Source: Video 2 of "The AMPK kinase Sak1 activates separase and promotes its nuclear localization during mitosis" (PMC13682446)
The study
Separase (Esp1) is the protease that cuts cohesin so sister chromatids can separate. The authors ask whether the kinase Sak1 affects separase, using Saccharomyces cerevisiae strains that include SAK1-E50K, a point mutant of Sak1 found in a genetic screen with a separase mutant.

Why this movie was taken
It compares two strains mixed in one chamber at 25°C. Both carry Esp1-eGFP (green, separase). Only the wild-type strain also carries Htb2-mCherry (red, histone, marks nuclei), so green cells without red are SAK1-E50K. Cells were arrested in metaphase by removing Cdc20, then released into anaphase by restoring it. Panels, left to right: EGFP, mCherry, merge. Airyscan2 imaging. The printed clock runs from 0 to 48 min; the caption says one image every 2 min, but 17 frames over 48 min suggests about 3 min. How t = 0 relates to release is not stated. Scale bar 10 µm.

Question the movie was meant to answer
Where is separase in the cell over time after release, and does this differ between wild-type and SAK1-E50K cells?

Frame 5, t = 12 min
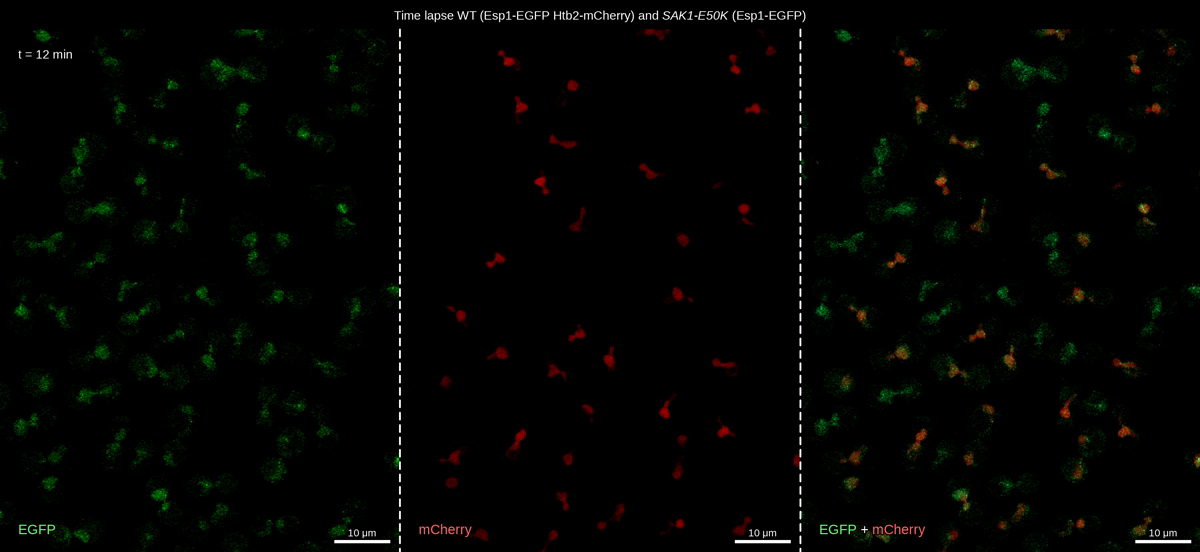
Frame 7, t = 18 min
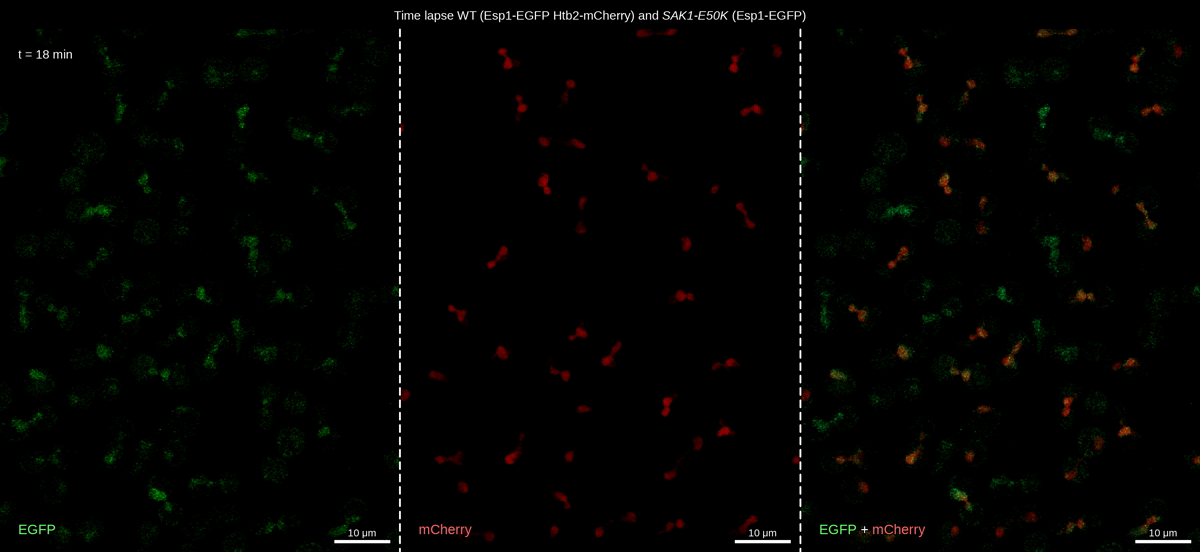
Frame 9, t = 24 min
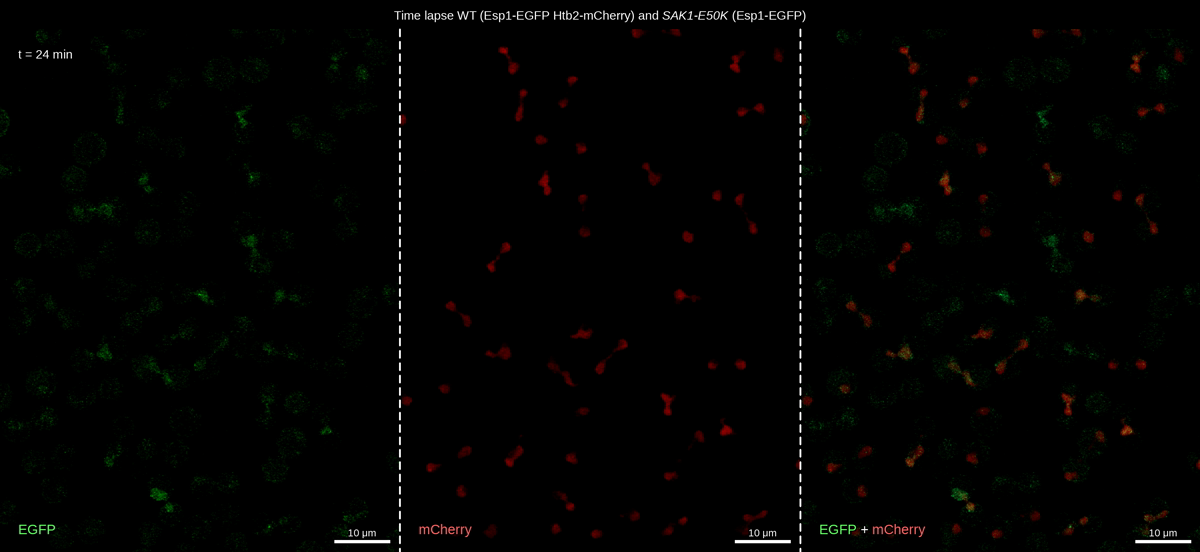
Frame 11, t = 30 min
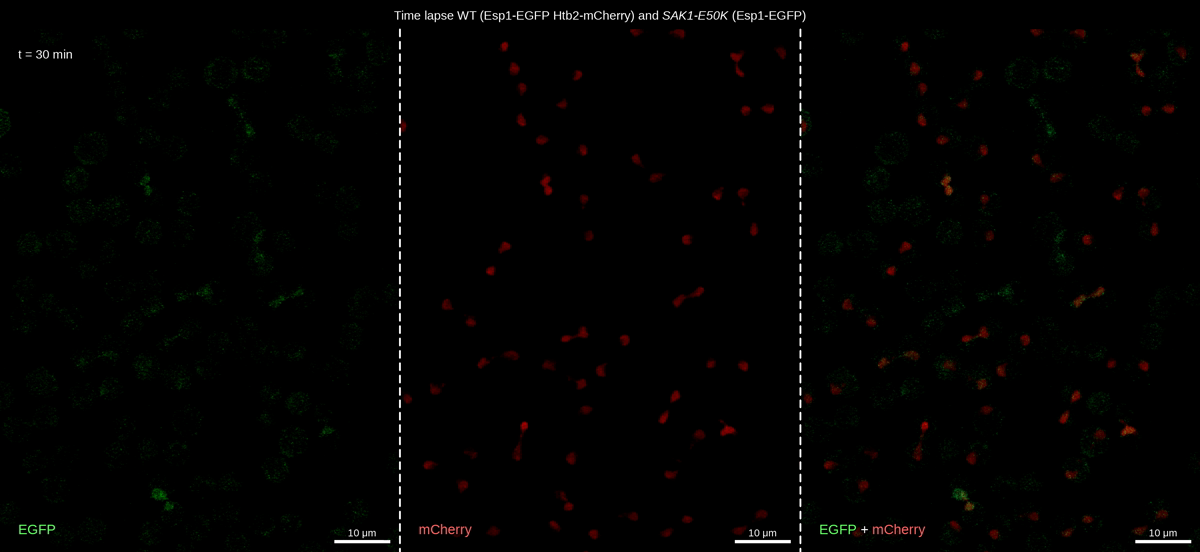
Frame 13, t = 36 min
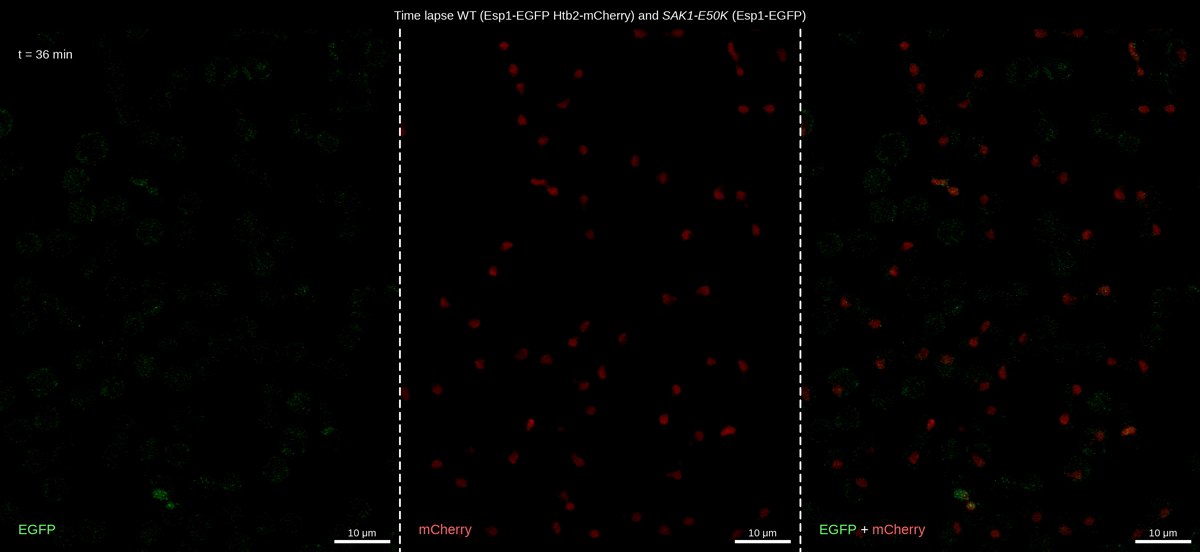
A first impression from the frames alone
Nuclear separase drops without matching cytoplasmic gain. Seen and measured in the notes: nuclear Esp1 falls steeply, yet cytoplasmic haze does not rise in step and whole-cell in-focus signal about halves after allowing for bleaching. Known: securin supports both nuclear localization and stability of Esp1. Inference: part of the separase pool may be degraded within minutes of securin loss, which would make clearance a way of turning activity down. Dilution into a large cytoplasm and the display black level could hide exported protein.

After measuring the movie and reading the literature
Separase leaves the nucleus; true loss remains unproven
As yeast cells divide, the separase glow in the nucleus fades within minutes without a clear brightening elsewhere, and spreading into a larger volume, bleaching and the dark cut-off of the display explain most but not certainly all of this, so the movie cannot say whether any separase is destroyed.

The movie alone cannot separate moved separase from destroyed separase: there are no raw 3D data, no bleach-only control and no translation-blocked blot, and one check came out against simple redistribution in the mutant strain.

What is seen is firm. Separase is concentrated in the nucleus in metaphase and leaves as cells divide. After bleach correction, nuclear Esp1-eGFP falls below half within four frames in 33 of 40 usable cells, and the whole-cell sum falls below 0.75 in 37 of 40, with medians of 0.47 in wild type and 0.52 in SAK1-E50K. In the same frames, cleared cells keep 0.34-0.52 of the relative signal of uncleared ones, so bleaching is not the cause, and red signal in wild type stays at 0.8-0.9, so gross defocus is not either. Drops recur in Video 4 (23 of 32 tracks) and weakly in Video 1 (4 of 17); Video 3, without nuclear concentration, shows no step.

Why the whole-cell signal halves is inferred. A slice through a small bright nucleus over-represents nuclear protein. With measured nuclear shares and a sphere model, full conservation predicts 0.54 in wild type, not distinguishable from the 0.47 seen (lower in 13 of 20, p=0.41). It predicts 0.68 in SAK1-E50K, and 18 of 20 cells fall below it (p=1e-5); the gap shrinks but persists at 14% bleaching per frame. At 7% wild type falls short too, in 16 of 20. The nuclear masks differ between strains, and the Methods passage does not say whether the movie is one plane, so I do not read this as proof of loss.

The missing cytoplasmic gain is a weak clue. The expected rise is 1.0-1.4 grey, and a simulated 0.94 rise is recorded as 0.3-0.6 because many pixels are clipped to black. A first measurement showed the cytoplasm falling, but fixed pixels away from the nucleus are flat: +0.13 and +0.36 grey, both intervals including zero.

The paper describes the nuclear decline and states that Esp1-HA is stable through early anaphase with a modest late reduction. The uncropped blot shows no halving in wild type by eye. No whole-cell balance was found.

Judgement: redistribution, with bleaching and clipping, is the main cause (65%); a modest true loss may be added (35%); loss of about half by degradation is unlikely (10%). The nearest known result is the source paper itself, and what remains new is an unresolved balance.

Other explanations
1. Modest late-anaphase loss added to redistribution (about 35%, can coexist with the main cause). For: E50K shortfall in 18 of 20 cells (median observed/predicted 0.78), WT 0.87; authors' 'modest reduction in late anaphase'. Against: WT shortfall not significant at its own bleach rate; sphere model and clipping uncertain.
2. Rapid degradation as the main cause, removing about half (about 10%). For: corrected whole-cell signal halves in both strains; securin is described as stabilising Esp1. Against: blots, WT slice prediction.
3. Bleaching alone (under 2%): cleared cells keep 0.34-0.52 of uncleared cells' relative signal in the same frame.
4. Gross focus loss (under 5%): red stays at 0.81-0.92 of its starting total (WT only; E50K carries no red).
5. eGFP quenching or tag clipping (under 5%): untested.

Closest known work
PMC13682446 (source, opened in passages): nearest. Same nuclear decline, plus blots of Esp1 through release with a modest late reduction. Left as new: only the single-cell whole-cell balance, which is inconclusive here.
PMC5880407 (opened in passages): says securin promotes Esp1 nuclear localization and stability, and blots Esp1 through a synchronous cycle (Fig. 1D, panel not viewed); no single-cell totals in the passages read.
PMC10760073 (opened in passages): C. elegans separase relocates at anaphase onset as securin is degraded; different organism and structures, no test of separase loss in the passages read.
PMC2193664 and PMC186323 (tried, not in the open collection): Esp1 and securin in yeast, known here only through citations.
Searches for separase turnover, including Cdc48/Cut1, showed no direct match in titles and openings.

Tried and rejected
- Moving-mask cytoplasm fell by 0.6-1.0 grey; in fixed far pixels this fall was absent. Early-frame gradient (7.0 to 4.1 grey from 4-6 to 14-16 px) suggests nuclear halo.
- A plateau in far cytoplasm of no-red cells (3.5-3.8 grey, frames 5-9) looked like exported protein but used a changing mask; not significant with fixed pixels.
- Video 4 import as calibration: cytoplasm falls 9.3 to 4.4 while nuclei brighten 24 to 44, so cytoplasmic Esp1 is visible on that display; synthesis and unknown bleaching prevent a balance.
- Video 6: untagged regions (n=20) 2.5 against tagged (n=14) 11.1 grey at the start, 0.2 against 1.0 at the end; some late haze may be background.
- Tobit latent means went below zero and were not used as a balance.
- In my first draft I called degradation 'not supported' and the drop largely explained; the per-cell counts do not allow that in E50K, so both were narrowed.

